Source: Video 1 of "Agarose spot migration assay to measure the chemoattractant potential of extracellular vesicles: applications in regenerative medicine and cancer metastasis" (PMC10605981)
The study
The authors adapt an agarose spot assay to measure how cultured cells move in response to extracellular vesicles (EVs) held in a small drop of solidified agarose. One setting pairs human umbilical vein endothelial cells (HUVEC) with EVs from mesenchymal stromal cells.

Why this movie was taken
It is the buffer control. The 5 µl spot contains low-melting-point agarose mixed 1:1 with PBS, without EVs. HUVEC were seeded around the spots on a fibronectin-coated well in complete growth medium (2% FBS). The single greyscale panel is a stitched 7 × 7 mosaic (×20 objective), so tile seams are visible; no fluorescent marker is used. The field was chosen at the spot's border, the curved line; the spot appears to be the lower-left side (inferred from the image). Methods state imaging every 30 min for 12 h at 37 °C; no clock or scale bar is shown, and the file's frame count does not clearly match that interval.

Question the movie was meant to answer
How do HUVEC close to and far from the border of a PBS spot move over time, and do any enter the spot?

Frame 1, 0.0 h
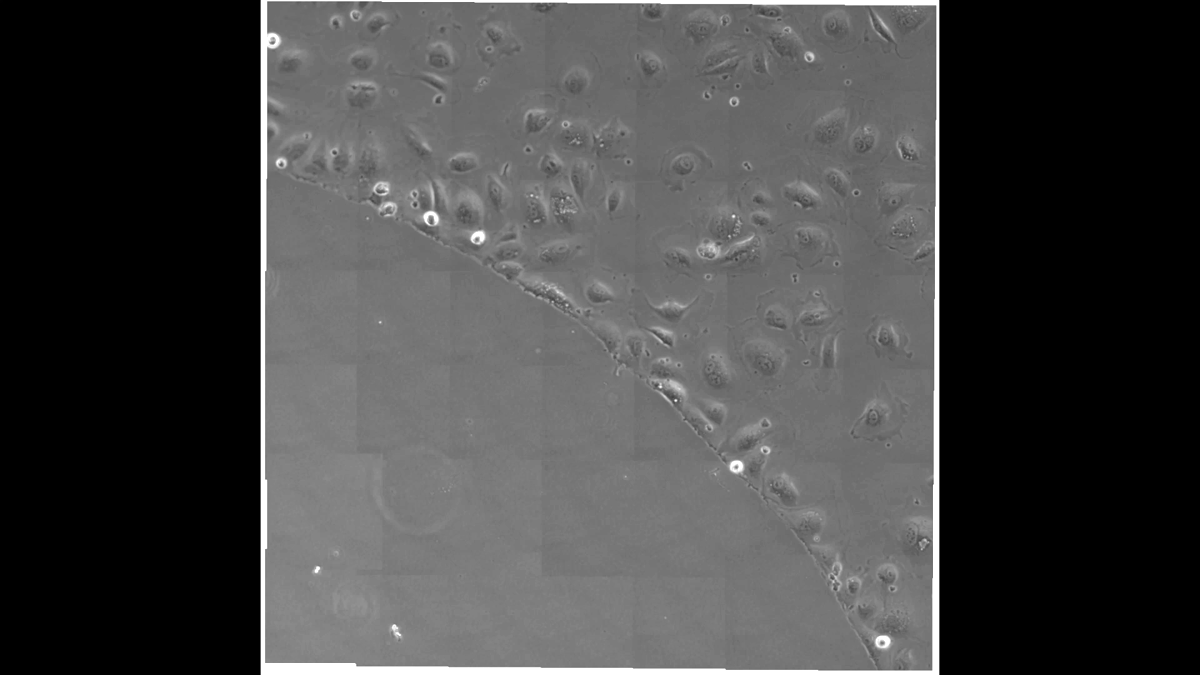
Human umbilical vein endothelial cells are crawling on fibronectin beside an agarose gel that offers them no chemoattractant. In such cells, integrins grip fibronectin while Rac-driven actin assembly pushes out a lamellipodium and actomyosin pulls the rear forward. VEGF or other cues from EVs can bias where protrusions form. Here the spot holds only PBS, and serum and growth factors bathe all the cells, so the expected behaviour is undirected wandering. Agarose itself carries no integrin ligands, so a cell entering the spot would probably have to squeeze beneath the gel along the well floor. The control therefore tests how far basal motility and contact with the edge alone can bring cells in.

At the start, the cells are attached and spread but well short of a monolayer. Many away from the border lie singly, with thin, ruffled skirts around a thicker nuclear region, and they point in no shared direction. Several at the border lie stretched along it, which suggests that the gel edge guides or blocks them. A few round, refractile cells sit there too; they could be dividing, poorly attached or dying, and one frame cannot distinguish these. No spread cells are visible inside the spot, so any later entry can be read against an empty baseline.

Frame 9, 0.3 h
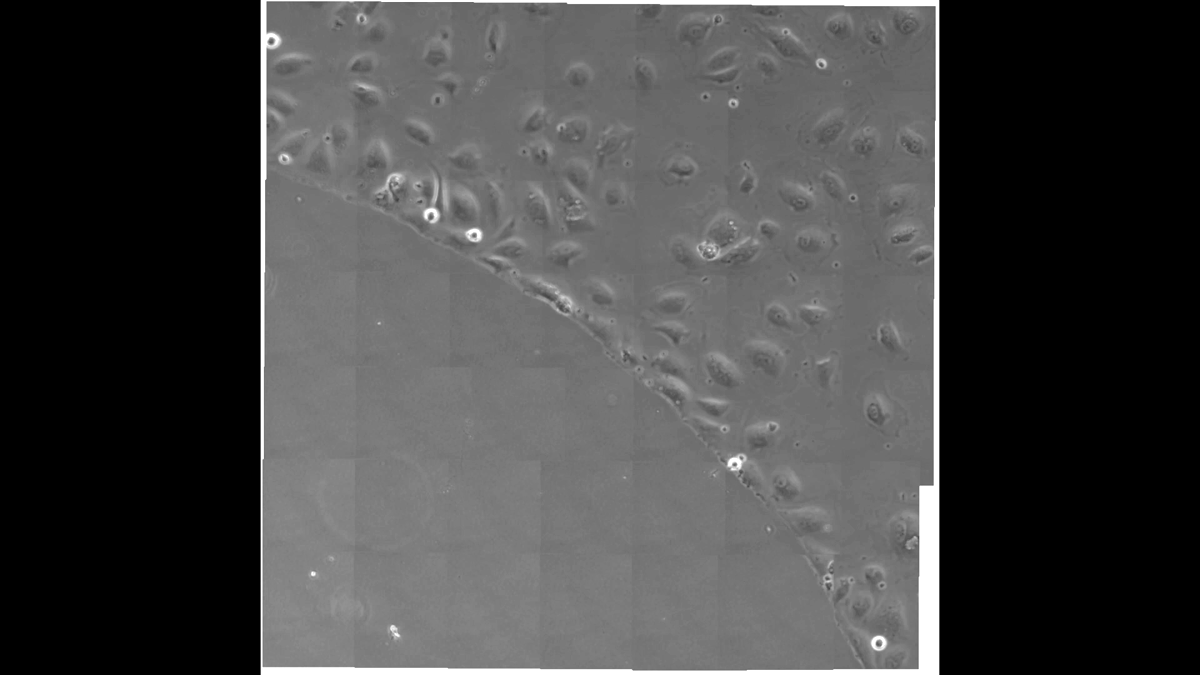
The endothelial cells are remodelling their protrusions without yet travelling far, as expected of basal motility with no gradient to favour one side. Away from the border, a cell with a broad, angular skirt has drawn in its pointed corner and keeps a smooth lamella on the opposite side; elsewhere, some spindle-shaped cells have become compact and one broadly spread cell has narrowed. These changes share no axis toward or away from the gel. Underneath, Rac-driven actin extension is probably alternating with Rho-dependent contraction and adhesion release. Thin skirts look fainter across the field, but softer focus may explain part of that.

At the border, cells remain stretched along the gel, and one granular cell appears to have contracted along it. No spread cell has entered the spot. Several rounded cells stay bright and undivided, though this interval is too short to exclude mitosis. All of this happens in one acquisition step. The recording holds only 40 distinct images, which means steps of about 18 min if it lasted 12 h, or about 20 h in total if images were taken every 30 min, so the labels cannot give reliable speeds.

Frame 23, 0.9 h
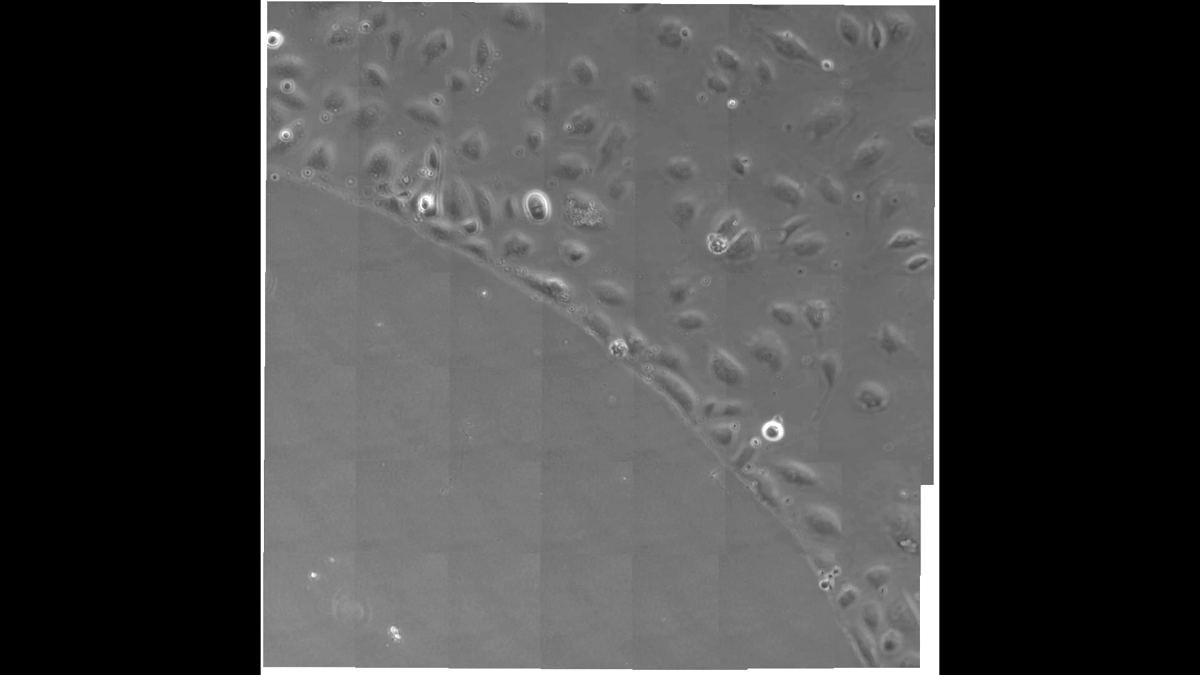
The endothelial cells are now proliferating as well as wandering. Near the lower stretch of border, a spindle-shaped cell rounds up with a dark bar inside, probably its metaphase plate, and at the next step two small cells lie side by side in its place. The parent probably dismantled most focal adhesions and stiffened its cortex before dividing; in other cells, focal-adhesion disassembly at mitotic entry is needed for rounding (PMC9106588). Rounding and separation span about two acquisition steps, too coarse to time mitosis. A neighbour and a cell farther along the border have since rounded up too; mitosis is likely, but neither has divided. Growth medium probably drives this cycling.

A rounded cell on the edge has also given way to small, darker, flatter cells, by respreading or division.

Farther out, a broad-skirted cell has become compact, while another narrows and leaves a long thin process, probably a slowly released tail. Protrusion still shows no shared direction, and no spread cell has entered the PBS spot, despite close contact with its edge.

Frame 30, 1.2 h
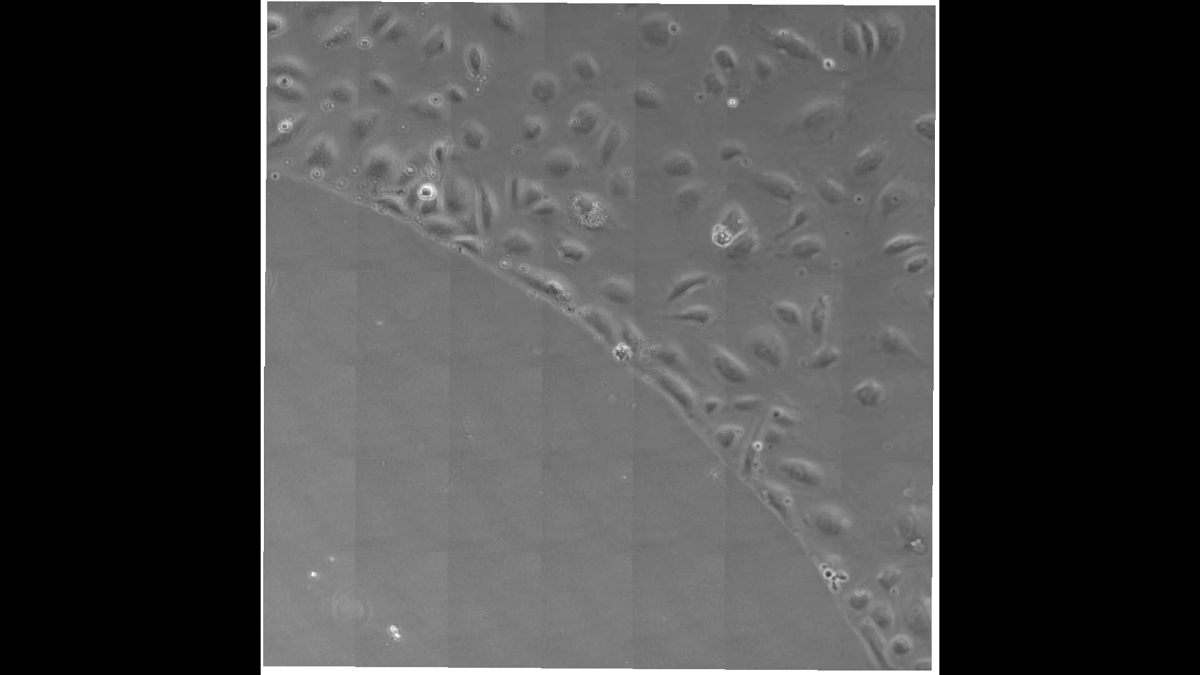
Both rounded endothelial cells suspected of mitosis have now divided. Next to the border, and farther along it beside the granular cell, each bright sphere has been replaced by two small, darker, flat cells lying close together. The daughters have probably rebuilt integrin adhesions to fibronectin as cortical tension fell, so cytokinesis and early respreading fit within one acquisition step. New cells near the gel therefore reflect proliferation as well as migration, and local crowding alone would not show attraction.

The long-tailed cell has withdrawn its process and become compact, with its body shifted slightly away from where the tail lay. This supports delayed adhesion release followed by actomyosin recoil. Two neighbours in mid-field have changed from ovals to tapered, elongated shapes, probably as they repolarised.

At the border, one cell has extended a long, narrow process outward, away from the gel, while another has stretched along the edge. With no spread cell inside the PBS spot, contact with its edge still has not led to entry.

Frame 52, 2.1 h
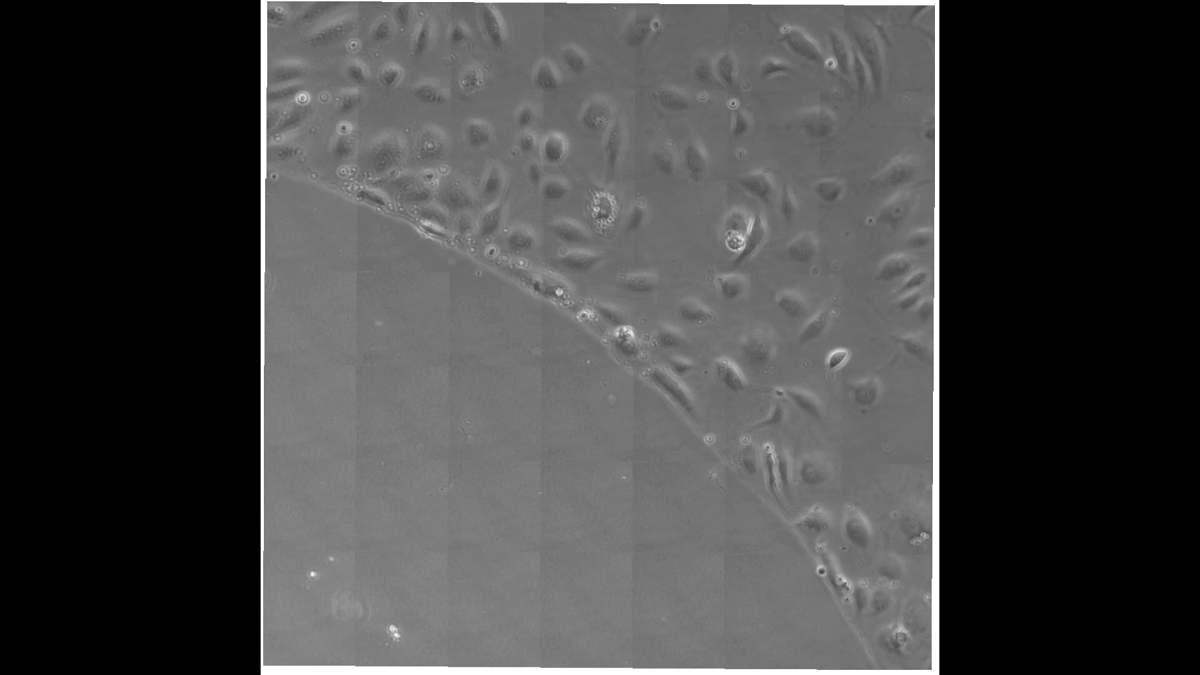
Another endothelial cell has completed division, this time away from the gel. A spread cell in mid-field first became compact with a bright rim, then appeared as two refractile spheres in contact, and now leaves two small, flatter cells close together. Rho-driven cytokinesis was probably followed by fresh integrin adhesion to fibronectin. This shows that proliferation is not confined to the border. The bright sphere near the upper border has also been lost among flatter cells, by division or respreading.

Toward the far side, three adjacent cells lengthen together into parallel spindles. Contact between neighbours probably aligns them, perhaps through VE-cadherin, without any gradient from the gel. Another cell stretched into a thin arc, then collapsed into a bright, lens-shaped body; this could be tail recoil, early mitotic rounding or detachment.

Cells at the border still lie along the edge or send processes to it, yet none has spread inside the PBS spot.

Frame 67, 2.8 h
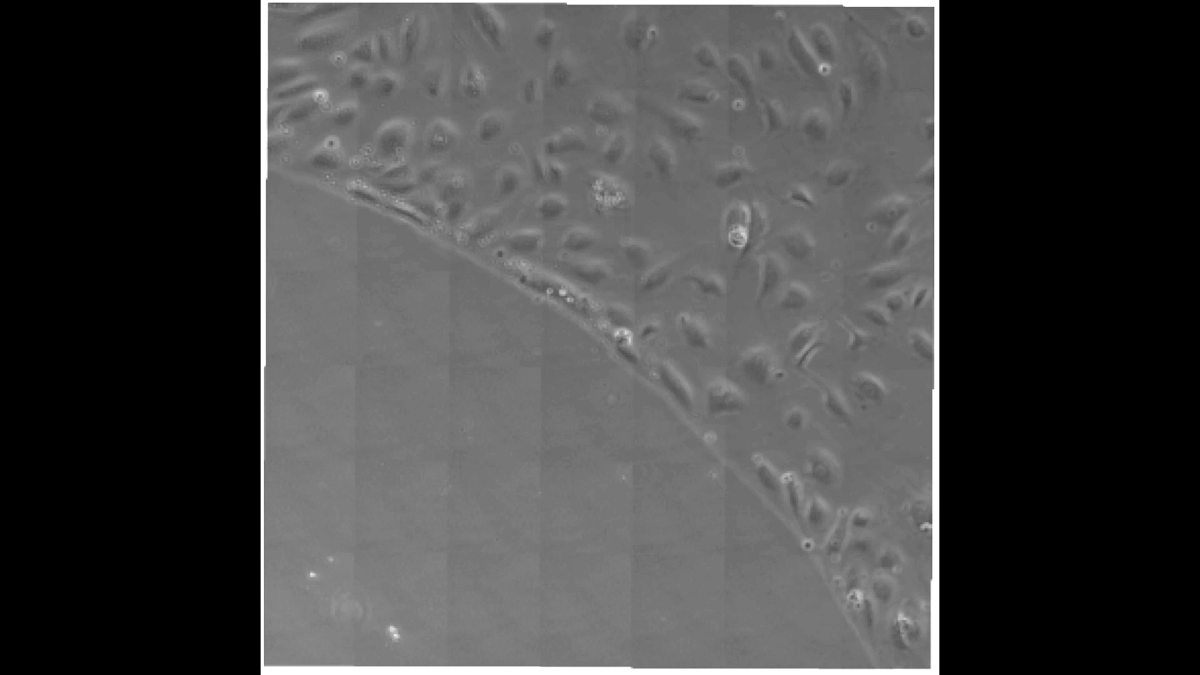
The lens-shaped endothelial cell of the last note was in mitosis: two small, flatter cells replace it, arguing against detachment or tail recoil. Near the lower border, an oval cell rounds into a bright sphere with a dark central bar, probably its metaphase plate, and then gives way to smaller, flatter cells. In the upper mid-field, the bright-rimmed cell also rounds and is followed by a cluster of flatter cells, probably including its daughters. Rounding and respreading each take about one acquisition step, so daughters rejoin the motile population quickly.

Parallel cells toward the far side have partly lost their alignment, suggesting transient contacts rather than a stable sheet. Near the lower border, a group of narrow cells has shifted along the gel, consistent with contact guidance. The granular mid-field cell begins this interval with a clear nuclear region ringed by round droplets and ends it as a blurred cluster of granules in nearly the same place. A ring of this kind suggests vacuoles inside a living cell more than debris from a dead one, and vacuolation can be either transient or a route to death (PMC5342458). No spread cell has entered the PBS spot; division and lateral movement add activity at its edge without producing invasion.

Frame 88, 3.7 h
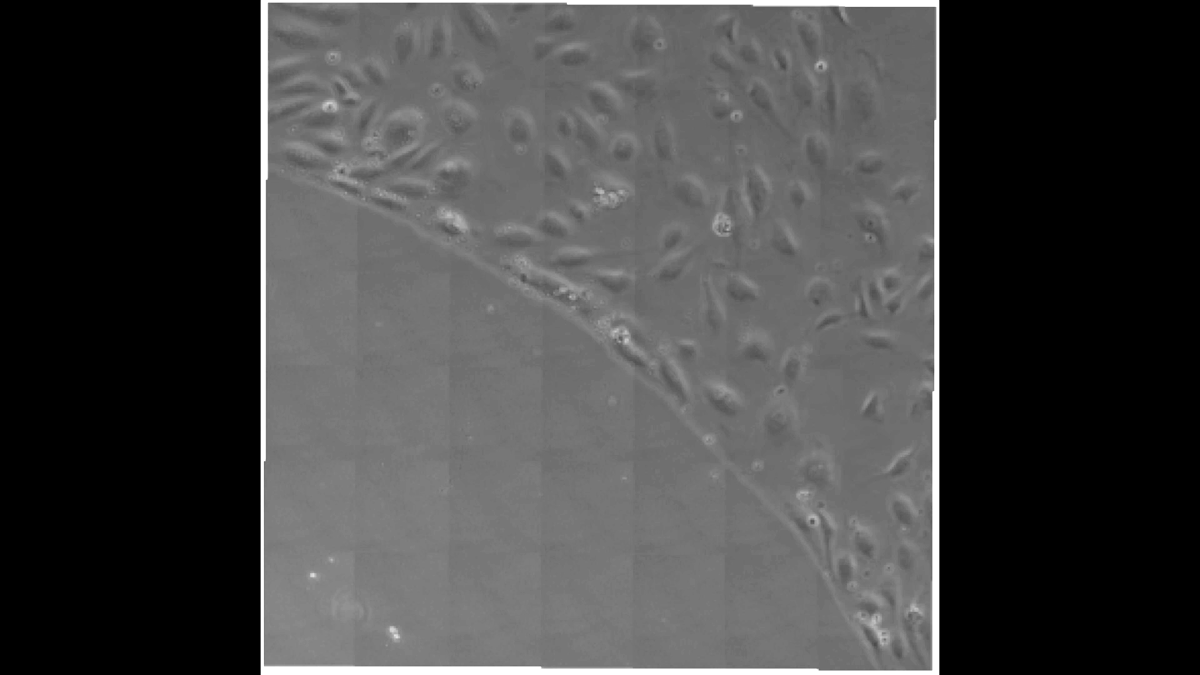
The endothelial cells keep dividing and wandering, and the edge redirects their movement rather than drawing them in. Toward the far side, a broad oval cell rounds into a bright dome with a dark bar, probably its metaphase plate, and one acquisition step later narrow cells lie close together in its place. Behind the upper border, a cell contracts into a bright-edged lens, shows as two dark bodies under one bright rim at the next step, and ends as two narrow cells, so division continues near the gel as well. The daughters probably rebuilt integrin adhesions as cortical tension fell.

At the lower border, narrow cells slide farther along the gel, leaving a stretch of edge sparsely occupied. Near the upper border, several cells lengthen into parallel spindles. Both changes fit contact guidance, with crowding probably adding to the alignment. A granular cell there contracts into a bright, compact mass, perhaps under stress.

The refractile sphere in mid-field stays undivided while the cell against it narrows and a neighbour changes shape, which makes mitosis unlikely and a dying or poorly attached cell more likely. The droplet-laden cell stays in place as its granules merge into fewer, brighter clusters, perhaps by vacuole fusion. The PBS spot still contains no spread cells.

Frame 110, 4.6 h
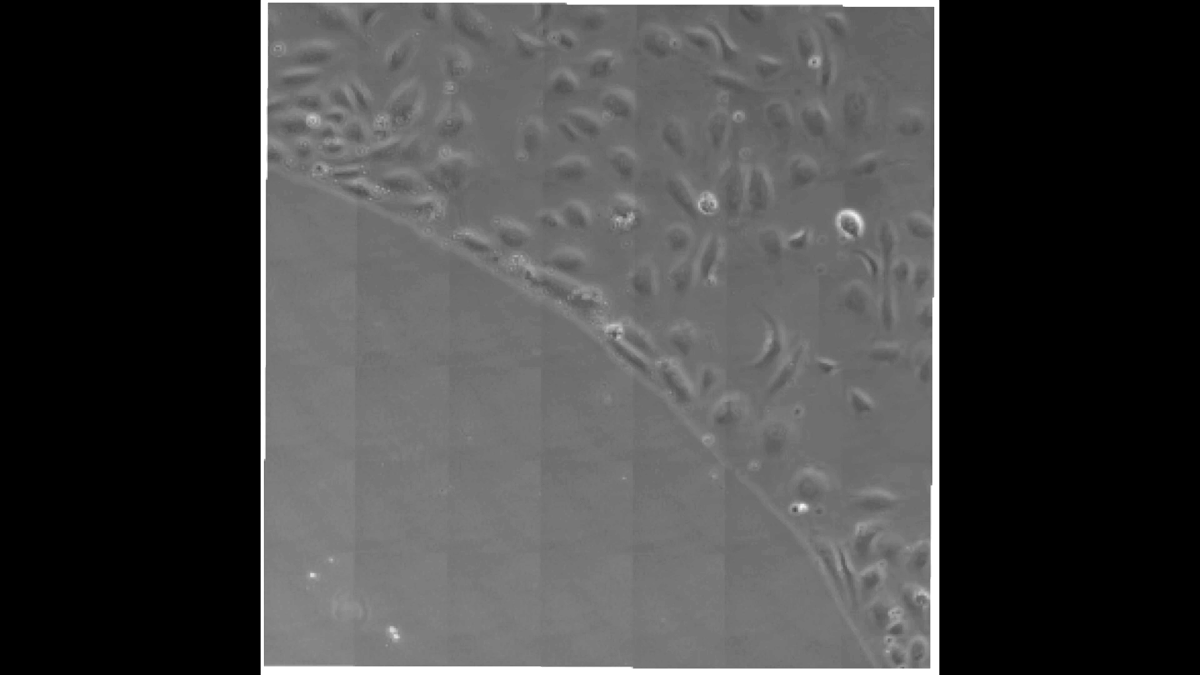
The endothelial cells keep adding daughters at the border without crossing it. The granular cell that had contracted near the upper border rounds fully into a bright sphere, and one acquisition step later a smaller, flatter cell lies along the gel in its place, beside a granular patch that may be its sister. Its contraction, which I read as possible stress, was therefore probably mitotic rounding. At the lower border, a bright paired profile also gives way to smaller cells, probably another division. Away from the gel, a broad, flat cell rounds up within the last step, probably entering mitosis as it releases adhesions and raises cortical tension; it has not yet divided.

Migration remains undirected: the tight group on the far side disperses, and a broad-skirted cell becomes a crescent with long, tapered ends, probably as its protrusions reorganise. The undivided sphere shifts slightly but stays round, which further weakens mitosis. In the droplet-laden cell, the granules gather to one side of a flat body, probably as it redistributes its vacuoles. No spread cell appears inside the PBS spot.

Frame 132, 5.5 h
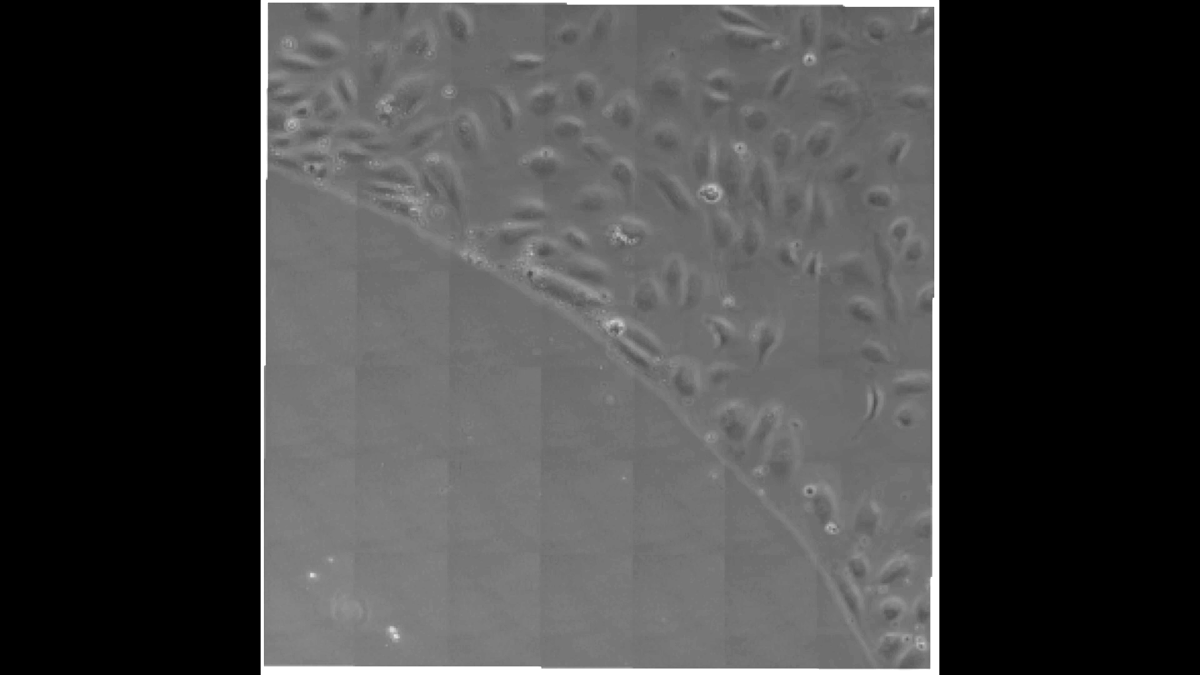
The endothelial cells keep crawling in opposite senses beside the gel, which argues against attraction to the PBS spot. A spindle-shaped cell in mid-field appears to move toward the border and lies against two broad cells by the end, while along the upper border cells pull away, leaving a gap marked by granules at the edge. One trails a long tail pointing back to that gap, probably a slowly released adhesion. The crescent cell keeps its long ends at first, then retracts them into one short taper, consistent with late adhesion release and actomyosin recoil.

The large rounded cell on the far side is replaced within one acquisition step by small, narrow cells, probably its daughters, although neighbours shifted too. At the upper border, another cell brightens and compacts, then narrow, parallel cells lie there; this could be division or respreading. The undivided sphere turns irregular and clumpy, strengthening the case for death. No spread cell has entered the spot.

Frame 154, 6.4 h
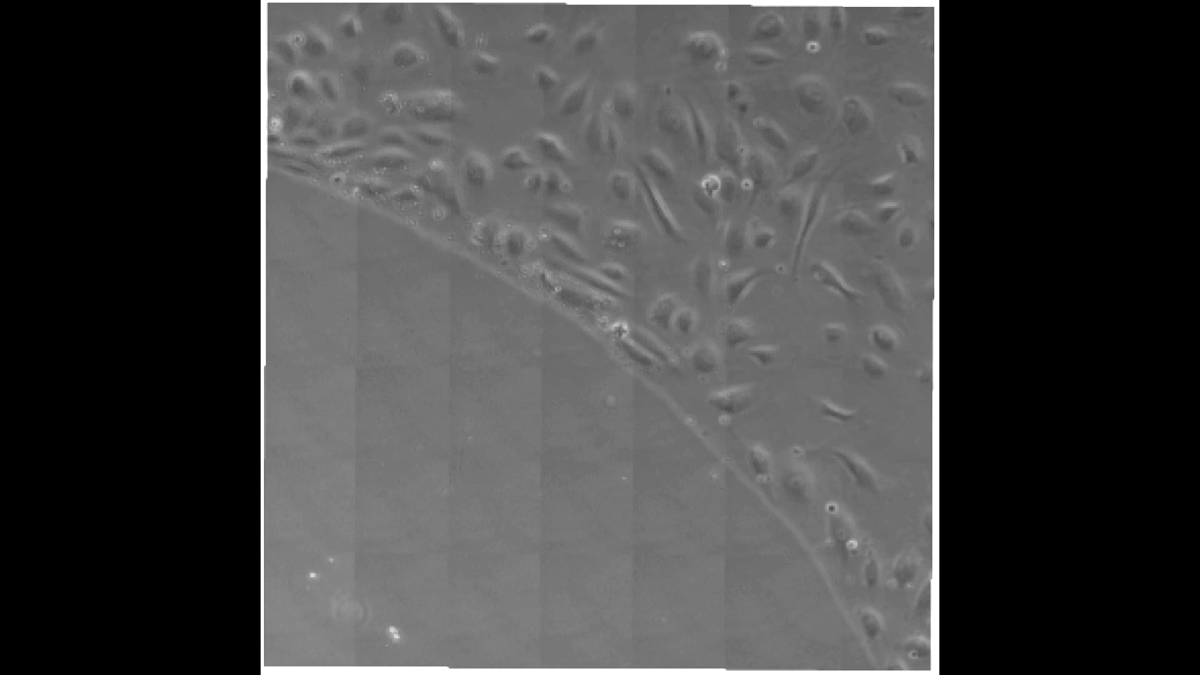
The endothelial cells are still dividing away from the gel, as their movements along it cancel rather than converge. In upper mid-field, a bright sphere appears and one acquisition step later gives way to two small, dark bodies, probably daughters starting to respread. Closer to the border, a cell contracts into a bright lens with a dark centre, then is replaced by two or so small cells, probably another division without complete rounding.

Along the edge, the gap left earlier is partly refilled by neighbouring cells, while a group at the lower border shifts along the gel, leaving edge behind it. Spindles in mid-field and on the far side lengthen and thin, probably because their front advances faster than rear adhesions release.

The droplet-laden cell keeps only scattered granules over an intact flat body, so its vacuolation looks transient rather than a step toward death. The irregular sphere persists undivided, and no spread cell has entered the PBS spot.

